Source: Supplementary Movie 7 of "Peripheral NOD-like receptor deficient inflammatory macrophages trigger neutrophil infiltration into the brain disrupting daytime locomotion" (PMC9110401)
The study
The authors use zebrafish larvae mutant for nlrc3l, a NOD-like receptor gene whose loss is already known to cause inappropriate macrophage activation and absence of microglia, to ask whether such immune disturbance affects brain activity and spontaneous swimming.

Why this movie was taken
It is the wild-type sibling (nlrc3l+/+) control, to be compared with a matching movie of a mutant. A live 6-day-old larva carries the pan-neuronal calcium sensor elavl3:GCaMP6s (green, brighter when calcium rises). No stimulus is described; imaging was done in ambient light. Single panel: one confocal optical slice, 40x objective, with white outlines marking the telencephalon (tele) and diencephalon (dien). The study imaged two depths through the diencephalon; which one this is is not stated. One image per second, played at 30 frames per second; the printed clock (minutes:seconds) runs from 00:00 to 04:59. Scale bar 25 µm.

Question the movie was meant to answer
What are the calcium signal levels and spontaneous neural activity in the outlined brain regions of a wild-type larva?

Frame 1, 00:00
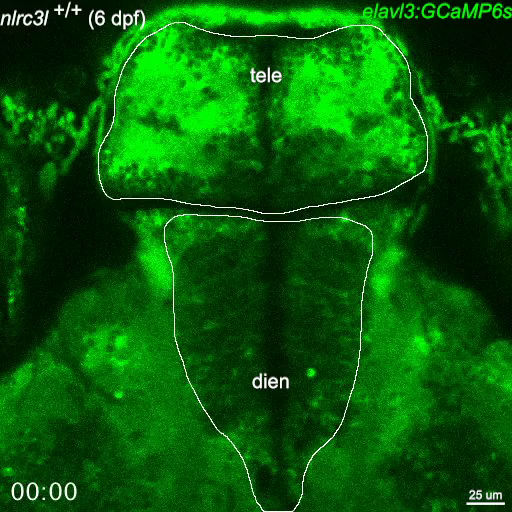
This is the forebrain of a wild-type larva, cut in one horizontal plane: the paired telencephalic lobes in front, the diencephalon behind, both split by a dark midline where the ventricle probably runs. Neurons make GCaMP6s from the elavl3 promoter. When a neuron fires, calcium enters through voltage-gated channels, binds the sensor's calmodulin domain and raises its fluorescence. GCaMP6s decays over about a second or more, so one image per second should report bursts and sustained activity rather than single spikes. Microglia and macrophages, the cells nlrc3l loss disturbs, carry no label here; this sibling supplies the baseline of spontaneous firing against which a mutant can be judged.

At the start the telencephalon is much brighter than the diencephalon. Its strongest signal lies in broad patches on both sides, probably neuropil, where axons and dendrites are packed together, bordered by cell bodies seen as rings around dark nuclei. The diencephalon is dim and fairly even, except for one bright cell-sized spot beside the midline, perhaps a neuron caught with high calcium. One frame cannot separate calcium from sensor abundance or tissue depth, so the regional difference is not yet evidence of different activity; only changes over time within the same cells will show firing.

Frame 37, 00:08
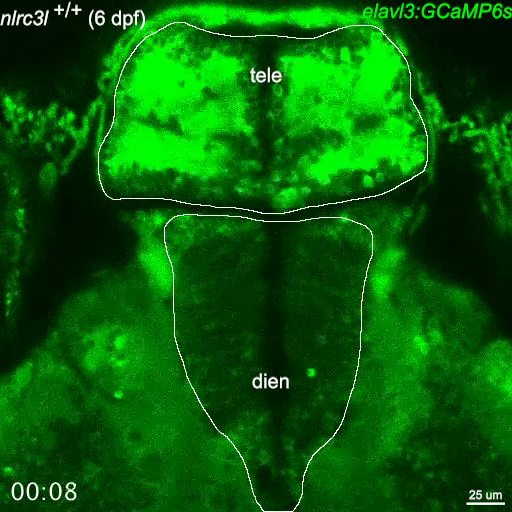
The telencephalon fires a large spontaneous burst that recruits both lobes. Its anterior medial neuropil dims a little until 00:06; then, within one second, the posterior neuropil of both lobes ignites together, and by 00:08 calcium is high there and across the lateral neuropil on both sides. Separate cell bodies stand out along the posterior margin and at the posterior midline, where the signal roughly triples, so cells and processes are probably active together. Shared input or excitation passed between the lobes through commissural axons could synchronise them; at one image per second neither lobe can be seen to lead. The brightest neuropil is saturated, hiding the peak.

Diencephalic neurons show no matching rise, and the skin and tissue landmarks hold steady, which argues against a general illumination or focus change. The bright diencephalic spot also stays constant, so it is less likely to be a neuron caught in a brief transient; strong sensor expression or sustained high calcium fits better.

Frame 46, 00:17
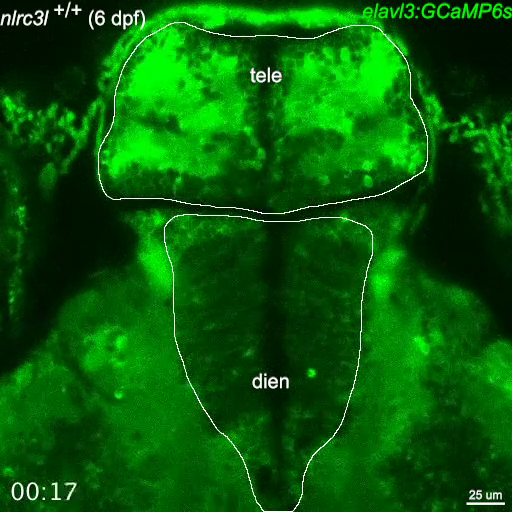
The telencephalic burst is ending, and its neurons clear calcium at different rates. The posterior neuropil of both lobes dims, with one intense patch beside the midline still strong at 00:12 and much weaker by 00:14. The cell cluster at the posterior midline fades over the same seconds and is nearly lost by 00:17. With firing reduced, pumps and exchangers probably return cytosolic calcium toward rest and the sensor releases it. The fall takes several seconds, longer than GCaMP6s usually needs after a brief spike train, so firing probably tapers off rather than stopping at once, although slow calcium clearance after a large load could also contribute.

The anterolateral neuropil stays bright, as it was at the start, which fits a high baseline or continuing activity. A few cell bodies along the posterior margin and midline also remain bright while their neighbours fade, so recovery is not uniform. Diencephalic neurons show no comparable change, so the burst's decline, like its rise, is largely confined to the telencephalon in this plane.

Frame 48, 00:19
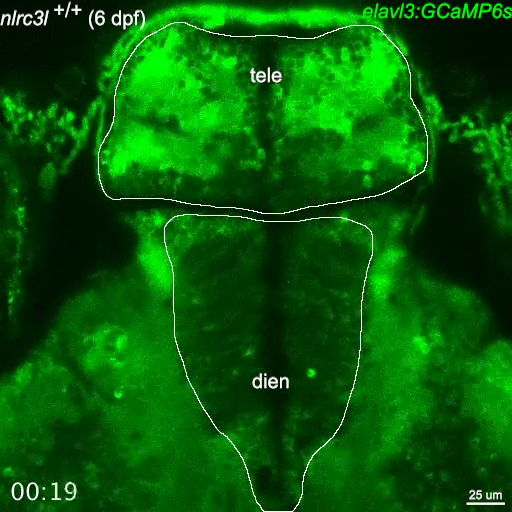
The telencephalic neurons keep relaxing after the burst, and the decline now reaches the anterior neuropil. The anterolateral patches shrink and lose intensity over these two seconds, most clearly in one lobe, where the neuropil between them and the midline also dims. At least part of their signal was therefore changing calcium rather than fixed sensor abundance; near-saturation could have hidden the start of this fall. Calcium clearance is probably outpacing entry as firing wanes, but fluorescence cannot separate the two.

Recovery remains patchy. Single cell bodies along the posterior margin of both lobes fade toward their surroundings, yet a small group beside the midline and a few lateral posterior cells stay bright. One medial neuropil patch in the opposite lobe also holds its signal, so some local circuits may still be active or clearing calcium more slowly. Diencephalic neurons and the surrounding skin change little, arguing against bleaching or a focus shift as the main cause.

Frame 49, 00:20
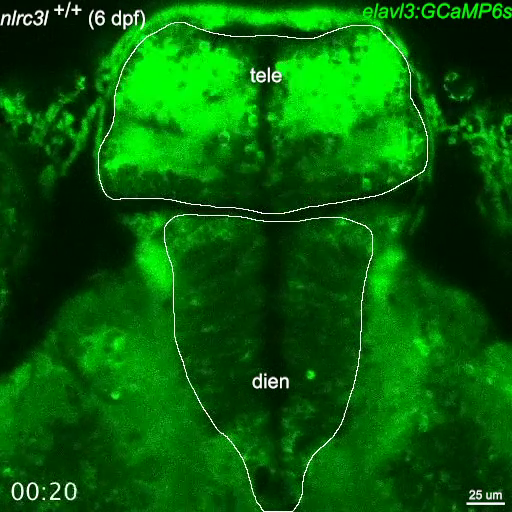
The anterior telencephalon fires a second burst, recruiting both lobes within one second and interrupting the recovery. Calcium signal surges through the anterior neuropil from its lateral patches almost to the midline, leaving small dark spots that are probably nuclei, from which the sensor is largely excluded. The posterior neuropil does not join: it dims slightly in one lobe, and in the other only a lateral patch brightens. This burst therefore engages a different set of circuits from the first, which drove the posterior neuropil strongly. Near-simultaneous onset in the two lobes fits shared input or fast commissural excitation, but one image per second cannot tell which lobe led.

The head tissue moves in the same second: structures beside the telencephalon, the probable midbrain and the bright diencephalic spot jump by 1 to 2 µm, as an attempted movement might cause, while the telencephalon itself moves by only a fraction of that. A changed plane can therefore explain the ring-shaped cell that appears outside the brain, and perhaps some of the new cells beside the midline, but hardly the broad anterior surge. Diencephalic neurons stay dim, so movement alone does not produce a diencephalic signal.

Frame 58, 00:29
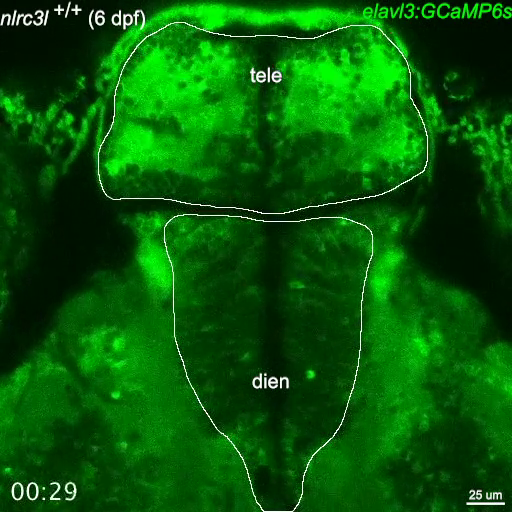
The second burst winds down in the anterior telencephalon while activity rises in the posterolateral neuropil. The anterior neuropil dims within two seconds in one lobe and more slowly in the other, and by 00:29 both lobes show patchy signal again. Meanwhile the posterolateral neuropil brightens to a peak around 00:24 to 00:26 in both lobes, then partly fades. This refines the last note: the lateral posterior circuits do join, but seconds later, while the medial posterior neuropil stays quiet. So long a lag is too slow for direct synaptic relay alone; gradual recruitment through recurrent networks or a separate input is more likely.

Several cell bodies beside the midline fade by 00:29, probably as calcium clears. The ring-shaped cell outside the brain persists, so the tissue seems not to have returned to its earlier position. In the diencephalon, one small elongated profile near the midline brightens by about 00:24 and remains visible, perhaps a single active neuron; its neighbours stay dim, so there is still no population burst there.

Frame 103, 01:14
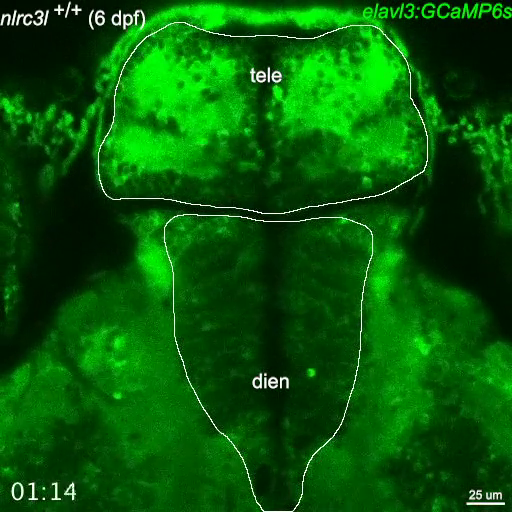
The telencephalon keeps cycling between active and quieter states, again mostly in its anterior neuropil. Medial anterior calcium surges in both lobes at 00:36 and again at 00:45, with a partial dip between, then drops within about three seconds to a lower level that lasts through 01:08 and climbs again by 01:14. Both lobes follow this rhythm in the same seconds, which supports shared drive or commissural coupling. The posterior medial neuropil stays quiet, so none of these episodes resembles the first burst.

The diencephalon produces its first small population event at 01:09. Anterolateral neuropil on one side rises by about 60 per cent, several cells including a ring-shaped one near the midline brighten, the opposite side responds weakly, and the probable midbrain brightens in the same second. The tissue does not shift and most of the signal fades by 01:14, so this is probably brief firing. A fainter rise at the same lateral edge accompanies the 00:35 to 00:36 surge. The elongated profile seen earlier fades by 00:52, as a transiently active neuron would.

Around 01:10 the anterolateral telencephalon briefly dims in both lobes while medial neuropil starts to rise, so these circuits are partly separate. Single cells also fire: a posterior midline cell stands out at 00:59 to 01:06, and an anterior one ignites within a second at 01:13.

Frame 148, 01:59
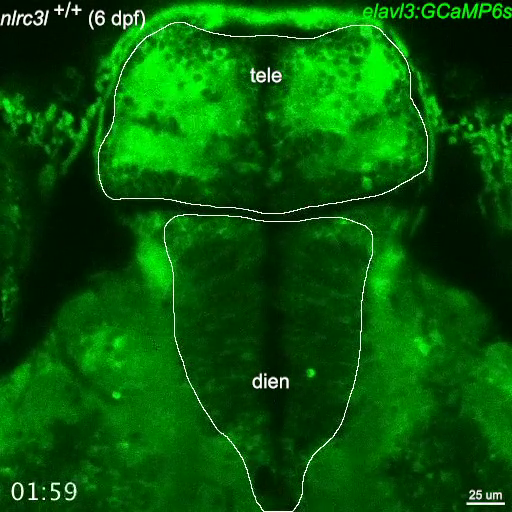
The telencephalon keeps firing spontaneously, and different circuits dominate in turn while the lobes stay largely in step. The anterior medial neuropil peaks in both lobes by 01:17, then declines unevenly, with one lobe rising again around 01:25 to 01:30. At 01:35 to 01:37 the posterolateral neuropil surges on both sides within the same few seconds, with a smaller rise in the posterior medial neuropil; it looks stronger in the lobe whose baseline is higher, but the gain is similar in both. That surge eases by 01:44. At about 01:50 the anterior medial neuropil rises in both lobes at once, before they settle to a moderate level at 01:59. Shared drive or commissural coupling therefore remains the likelier explanation, with some activity generated locally in each lobe.

Single neurons fire too. The intense anterior midline cell fades over several seconds and is gone by 01:22 while a neighbour stays in place, favouring a calcium transient over drift. A posterior-margin cell ignites within a second at 01:50 and decays by 01:57 without a surge in the posterior medial neuropil around it, so it may be active apart from its local population.

Diencephalic neurons remain dim and the bright spot steady, with no further population event in this interval.

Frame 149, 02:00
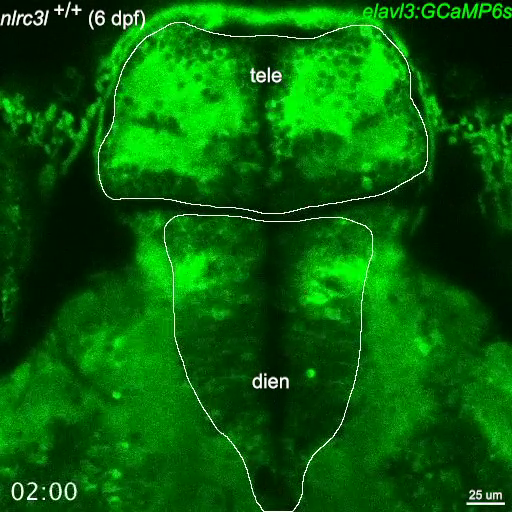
Neurons in the anterior diencephalon fire together within one second and on both sides, far more strongly than at 01:09. Broad lateral patches, probably neuropil or fibre tracts, more than double in brightness near-symmetrically, and several cell-sized profiles brighten medial to and just behind them, more evidently on one side. The posterior diencephalon stays dim, so a restricted circuit is engaged. Scattered cells in the lateral posterior tissue, probably midbrain, brighten in the same second and may belong to the same event.

The telencephalon bursts with it: calcium surges through the anterior and medial neuropil of both lobes, somewhat more in one, and cells beside the midline brighten. Its posterior medial neuropil rises only slightly. Shared input or tele-diencephalic connections could couple the regions, but the leader is unresolved.

Neither the telencephalon, the tissue beside it, the midbrain nor the bright diencephalic spot shifts measurably as the burst starts, and the bright tissue flanking the diencephalon brightens slightly rather than dimming. Movement or a tilt is therefore an unlikely cause; a rise in calcium fits.

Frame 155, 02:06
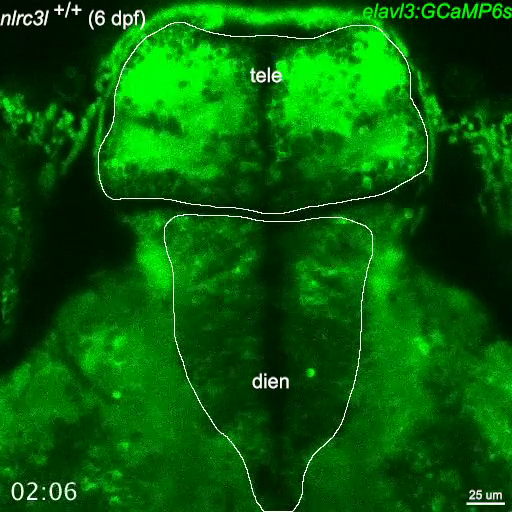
Neurons of the anterior diencephalon finish a brief burst while the telencephalon stays active. Their calcium signal spreads toward the midline through 02:01 and 02:02, with more cell-sized profiles joining on both sides, then falls steeply from about 02:03. Half of the rise is lost about four seconds after the peak, and by 02:06 mainly thin oblique streaks, probably neurites, and a few small profiles stand out. Such a rise and multi-second decay fits calcium clearance after a short period of firing. The cells that lit up in the lateral posterior tissue fade over similar seconds, and nothing shifts position, so the loss is not a change of plane.

Telencephalic activity outlasts this burst and shifts location. Medial neuropil fades by 02:06 in one lobe but stays strong in the other, and the anterolateral neuropil of both lobes remains intense. The two regions therefore fired together but ended separately, suggesting a transient shared input or coupling, with local circuits probably sustaining telencephalic firing.

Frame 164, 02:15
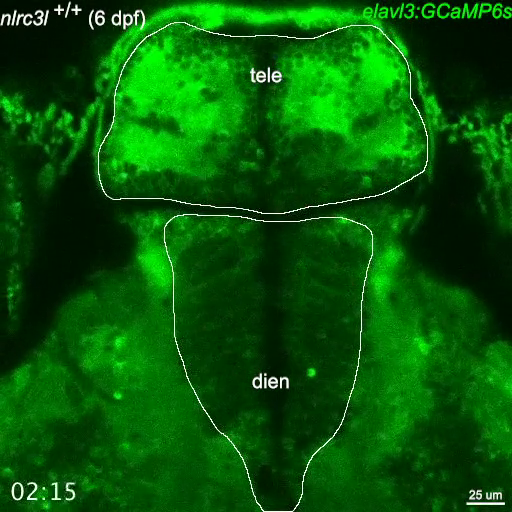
The anterior diencephalon completes its return toward baseline while the telencephalon fires once more and then quiets. The thin oblique streaks and small diencephalic profiles fade gradually and are nearly gone by 02:15. The flanking tissue and the bright diencephalic spot hold their positions throughout, so this last phase of decay is calcium clearance rather than movement.

In the telencephalon, the anterior neuropil of both lobes dims by 02:08, recovers laterally from 02:10, and peaks at 02:13, when medial neuropil jumps in both lobes within one second; it then falls again. The diencephalon shows no matching rebound, so telencephalic circuits can probably re-excite themselves, or receive input the diencephalon does not share. The rebound is strongest in a compact medial patch of one lobe, which lingers at 02:14 to 02:15 as the anterolateral patches shrink, suggesting local activity.

A cell body beside the posterior midline brightens at 02:09 to 02:10 and fades by 02:14, while a neighbour stays visible: probably a single-neuron transient.

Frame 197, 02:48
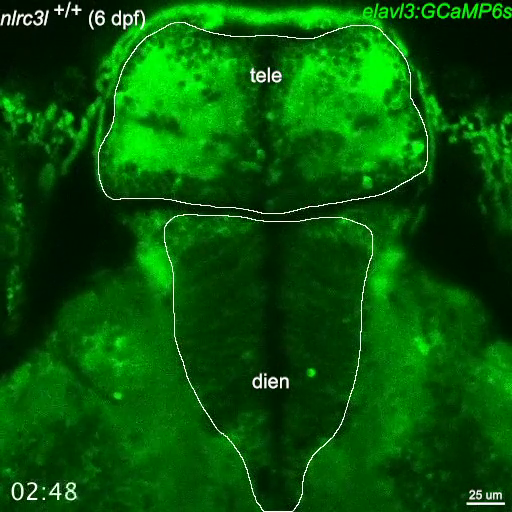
The telencephalon goes through another cycle of activity while the diencephalon rests. The compact medial patch fades, and by 02:22 to 02:23 the anterior neuropil of both lobes is at one of its quietest levels. It rises again by 02:32, mainly in one lobe, and is strong in both by 02:37, when the posterolateral neuropil of the opposite lobe also brightens. Both lobes ease by 02:42, but by 02:48 one anterolateral patch is intense again while medial neuropil on that side dims. Shared drive probably recruits both lobes, with local circuits then sustaining or restarting firing on one side.

In the same lobe, two neighbouring cells at the posterior margin behave differently. Both brighten by about 02:20, but one then stays bright while the other fades to a low point at 02:36 to 02:37, as the anterior neuropil peaks, and returns within a few seconds. With no tissue shift, repeated firing of that neuron out of step with its neighbour and with the larger population is likely.

Diencephalic neurons show no further burst, so telencephalic activity does not routinely recruit them in this plane. The probable midbrain brightens briefly on one side at 02:39, also without them.

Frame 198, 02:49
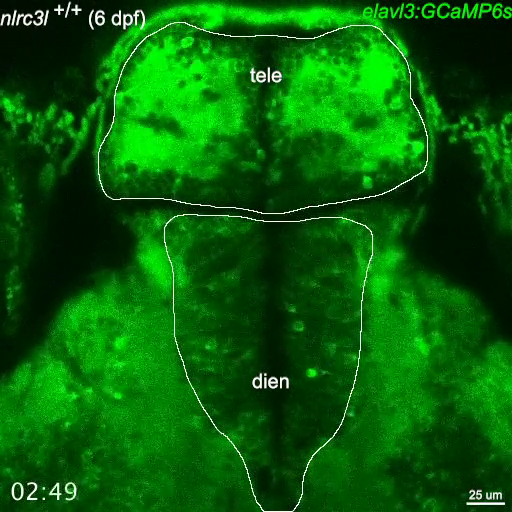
Neurons across much of the imaged brain become active together within one second. Calcium rises broadly in the tissue on both sides of the diencephalon, probably midbrain, most evidently on one side. In the diencephalon, scattered cells brighten in its middle portion, including a ring-shaped cell near the midline, and short, transversely oriented streaks appear, probably neurites. This event reaches further back than the burst at 02:00, and its anterolateral patches are much weaker, so it probably engages a partly different circuit; with its midbrain partner and ring-shaped cell it looks more like a larger version of the 01:09 event.

The telencephalon joins: medial neuropil strengthens in both lobes and an anterior cell body lights up, while the posterior medial neuropil of one lobe stays dim. Such wide co-activation suggests a common drive, perhaps an arousal signal, though the leader is unresolved.

The skin barely changes, arguing against brighter illumination, and no part of the imaged tissue shifts measurably. A depth shift is therefore unlikely, and the larva makes no visible movement as at 00:20, though an attempted swim without displacement remains possible.

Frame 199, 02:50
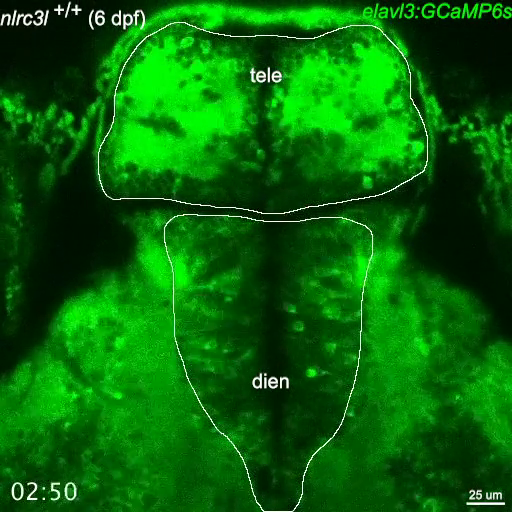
Neurons of the diencephalon are still being recruited, so the event that began a second ago is building into a bilateral burst. Calcium rises sharply in a compact patch at each lateral edge, probably neuropil or a fibre tract, and in oblique streaks and cell-sized profiles between these patches and the midline. The streaks are probably neurites linking medially placed cell bodies to the lateral neuropil, so cells and processes seem active together. The posterior tip stays dim. Because the lateral patches now light up, this event probably shares more circuitry with the 02:00 burst than I suggested, while also engaging cells further back.

Telencephalic neuropil intensifies in both lobes, anteriorly and medially, to near saturation, but its posterior medial part remains quiet. The regions are therefore rising together again, which supports occasional common drive or coupling. Cells beside the telencephalic midline and the bright diencephalic spot hold position, making calcium a better explanation than a new depth shift.

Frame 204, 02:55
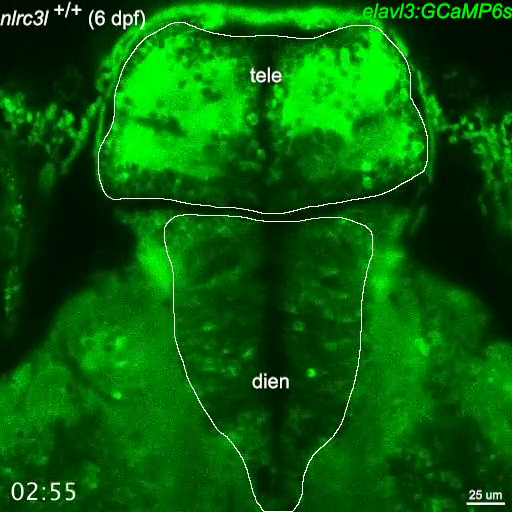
Diencephalic neurons reach the peak of their large second burst at about 02:51 and then clear their calcium. The lateral-edge patches fade first, losing half of their rise in about three seconds, while the oblique neurites and middle cell bodies take about four and remain visible at 02:55. Smaller, densely packed processes may extrude calcium faster than somata, or their input may stop sooner. This decay happens in place: the bright spot and the tract-like tissue just outside the lateral edge hold position, so it reports real activity rather than a depth shift.

The probable midbrain on either side peaks by 02:50 to 02:51 and relaxes, dropping most between 02:51 and 02:52. A small cluster there stays bright as its surroundings fade, so a few cells may remain active or carry a high baseline.

Telencephalic neurons outlast both, as after the 02:00 burst. Their anterior neuropil stays near saturation in one lobe and eases moderately in the other, while the posterolateral neuropil of one lobe and the posterior medial neuropil of both brighten to about 02:52 and decline by 02:55. A brief common drive followed by local telencephalic firing remains the likeliest explanation.

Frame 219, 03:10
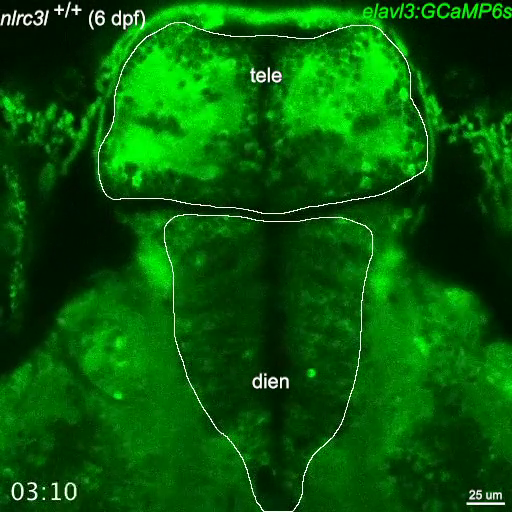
The telencephalon keeps cycling after the shared burst, while the diencephalon returns to a low level and then fires a weaker population event. Anterior neuropil dims in both lobes by 02:58, surges again by 03:02 and eases by 03:08. The diencephalic streaks and cell bodies keep fading through this surge and are almost gone by 03:05, so it again looks generated by telencephalic circuits, or by input the diencephalon does not share.

Single neurons follow their own timing. A ring-shaped cell beside the telencephalic midline fades by 02:58 and reappears in the same place by 03:08, probably firing again. By 03:10 cells at the posterolateral margin of one lobe and the lateral edge of the other stand out as nearby neuropil eases.

From 03:07 many small profiles in the anterior and middle diencephalon brighten on one side, raising the signal there by about a third, with one anterior profile on the other side. The probable midbrain's outer rim joins on both sides by 03:09. The tissue does not shift, so this is probably a small, mostly one-sided version of the 02:49 event, without a telencephalic surge.

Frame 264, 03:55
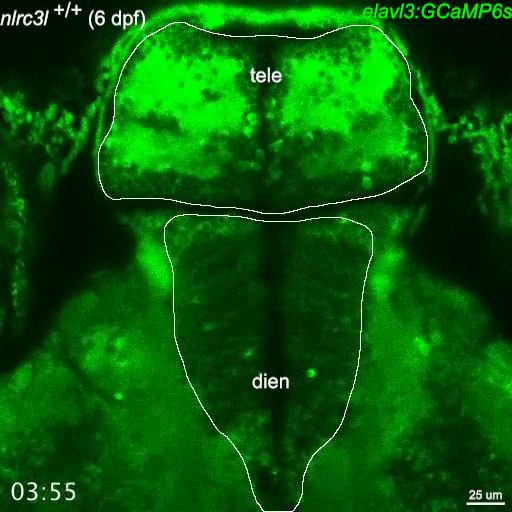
The telencephalon passes through a longer moderate phase and then fires another strong bilateral burst. Its neuropil eases by 03:18 and stays patchy until a brief rise of the anterior medial neuropil in both lobes at 03:42 to 03:44. At 03:50 the anterolateral patches dip in both lobes, and at 03:53 the anterior and medial neuropil of both surges within one second, staying high at 03:55 with a cluster of bright cell bodies beside the midline. The posterior medial region stays dim, so this again looks like the anterior circuit, coordinated across the lobes by shared drive or commissural coupling.

In the quieter phase, one neuron in that posterior medial region shows a clear transient: its cytoplasm brightens from about 03:18, holds for nearly ten seconds and fades by 03:32, without a matching neuropil surge. Such sustained but sparse firing suggests the region is not silent.

The diencephalic and midbrain signals seen at 03:10 fade by 03:18, as calcium clearance in place would produce. At 03:55 only a few small diencephalic profiles stand out, so the telencephalic burst has not recruited a comparable diencephalic population in this plane.

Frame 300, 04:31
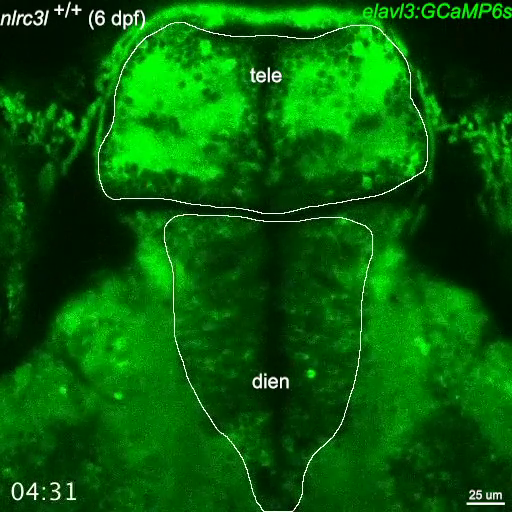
Diencephalic neurons fire strongly together a third time, after half a minute in which the telencephalon stayed active without them. The diencephalon is quiet up to 04:30; by 04:31 many cell-sized profiles and short oblique neurites are bright in the middle portion on both sides, with patches at the lateral edges. The rise is roughly half of baseline or less, smaller than at 02:00 and 02:49. The probable midbrain brightens too, so this resembles the 02:49 event and again suggests occasional common drive, perhaps arousal. The tissue does not shift and the flanking tissue does not dim, so calcium rather than a depth change explains it.

Before this, the telencephalon fires a posterior burst at about 04:14. Cells at the posterior midline nearly double in brightness within one second, mostly on one side, and the posterolateral and posterior medial neuropil of both lobes rises with them, then fades by about 04:19. It is a weaker echo of the first burst, and the diencephalon does not join. The midbrain rim brightens alone around 04:20. Telencephalic activity therefore rises before the diencephalic event, but the gap of many seconds does not suggest a trigger.

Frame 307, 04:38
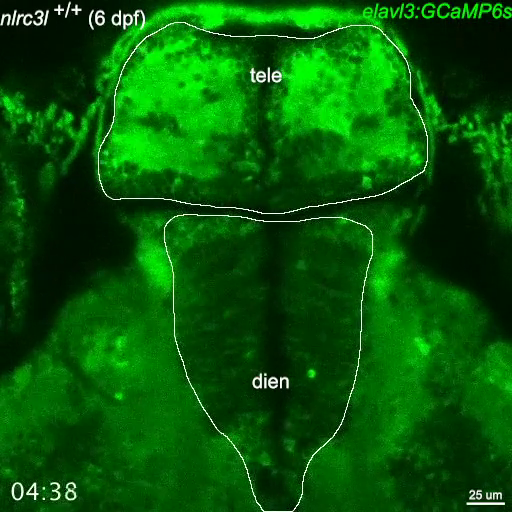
The third strong diencephalic burst ends as its neurons clear calcium, while telencephalic firing outlasts it and moves to other cells. Cell-sized profiles and oblique neurites in the middle diencephalon peak at 04:31 to 04:32, lose half of their rise in three to four seconds and leave only faint traces by 04:38. The probable midbrain dims sooner, losing half in about two seconds. The bright diencephalic spot and the surrounding tissue stay in place, so this gradual decay reports a real burst, as after 02:49.

In the telencephalon, the medial neuropil strengthens in both lobes by 04:32 and stays bright longer in one. There, the near-saturated anterolateral patch drops sharply between 04:36 and 04:37 while the medial neuropil beside it holds, and the anterolateral neuropil of the opposite lobe begins to fall in the same second but more slowly. Neighbouring subcircuits can therefore stop at different times, even as matching regions of the two lobes follow each other. A few cell bodies beside the posterior midline stand out by 04:36, joined by another at 04:37, while their surrounding neuropil stays dim. This is probably sparse local firing, out of step with the larger population.

